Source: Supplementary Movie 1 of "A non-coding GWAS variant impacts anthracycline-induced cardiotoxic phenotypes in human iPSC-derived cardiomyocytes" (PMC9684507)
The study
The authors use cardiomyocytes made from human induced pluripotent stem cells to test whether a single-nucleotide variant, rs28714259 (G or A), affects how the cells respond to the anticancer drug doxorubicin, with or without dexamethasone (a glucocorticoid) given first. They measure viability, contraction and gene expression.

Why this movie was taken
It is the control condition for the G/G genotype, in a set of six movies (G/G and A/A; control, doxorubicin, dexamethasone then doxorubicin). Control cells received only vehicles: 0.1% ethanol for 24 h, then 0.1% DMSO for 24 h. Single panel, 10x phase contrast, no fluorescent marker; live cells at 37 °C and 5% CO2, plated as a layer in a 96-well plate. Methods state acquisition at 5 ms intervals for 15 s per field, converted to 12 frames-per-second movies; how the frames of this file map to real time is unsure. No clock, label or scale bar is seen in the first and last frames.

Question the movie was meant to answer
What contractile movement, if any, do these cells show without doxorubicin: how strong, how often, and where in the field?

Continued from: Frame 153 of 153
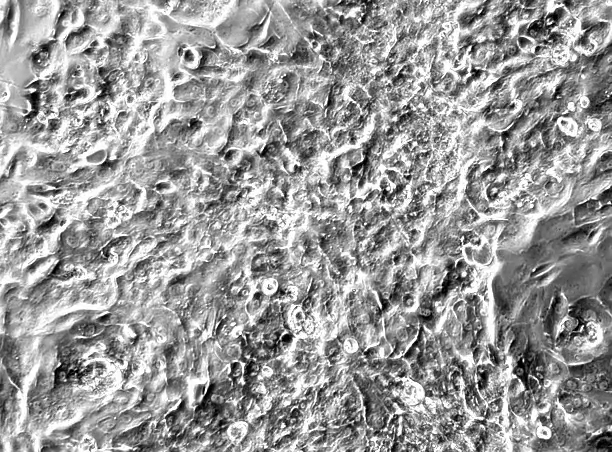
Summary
These human iPSC-derived cardiomyocytes form a nearly continuous sheet that contracts on its own. In such cultures generally, an action potential releases calcium, myosin shortens the sarcomeres, and calcium removal plus elastic recoil restores the resting shape. Only the resulting movement is seen here. The sheet contracts six times, with onsets near frames 7, 30, 55, 85, 108 and 131. Distant patches start within about a frame of each other; shortening peaks three to five frames after onset, sags slowly, then releases quickly, and cells are nearly back at rest by about frames 18, 42, 66, 96, 119 and 142. Each beat lasts about 11 to 12 frames, and the cells hold still between beats. Onsets are 23, 25, 30, 23 and 23 frames apart. The same regions move in the same directions each time, and the sheet stays attached, without lasting shortening.

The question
Vehicle-treated G/G cells beat clearly and in a coordinated way. How strong: displacement is a small fraction of a cell's width, but about ten times the resting jitter and nearly equal from beat to beat. How often: six beats with a mean gap of about 25 frames, or about 29 per minute at 12 frames per second and about 25 if the file spans 15 s. Where: more than half of the field moves, most along the lower edge, around the central ridge and at the upper left; the thin areas hardly move, and rounded bodies are only nudged. Compare frames 7 to 18, 30 to 42, 55 to 66, 85 to 96, 108 to 119 and 131 to 142 with the quiet frames 43 to 54 and 67 to 84. Displacement is not force, and one well cannot show a drug or genotype effect. Indeed, the paper's G/G doxorubicin movie also beats, less evenly and with displacement no smaller.

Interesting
The pause varies more than the twitch: one gap is 30 frames, three are 23, yet every beat has a similar length. All patches stay silent together during the long gap, so a late pacemaker impulse explains it better than failed spread. Confidence is moderate. Voltage imaging would test it. The beat after the long gap is also about a tenth larger than those after shorter gaps, which could reflect fuller calcium stores; confidence is low, and pacing at set intervals with calcium imaging would test it.

Some regions lead and others follow. The cells around the central ridge, at the upper left and along the lower edge shift first, and tissue between them reaches its peak several frames later, in the same order at every beat. The ridge cells slide back while the rest of the sheet is still shortened. Connected regions may be pulling against each other, the later ones being slower, stiffer or passive. In other iPSC-cardiomyocyte sheets, contraction likewise starts at several sites (PMC7511828). I am fairly sure of the order, though video compression may exaggerate the delay, but not of the cause. High-speed calcium imaging with motion mapping, followed by troponin T staining, would separate these.

The thin right-hand region keeps its slits unchanged through all six beats although it joins the moving sheet. Its flat cells are probably not contractile and are firmly attached, or the pull fades before reaching them. Confidence is moderate for the stillness and low for the reason. Troponin and vimentin staining with traction-force imaging would test it.

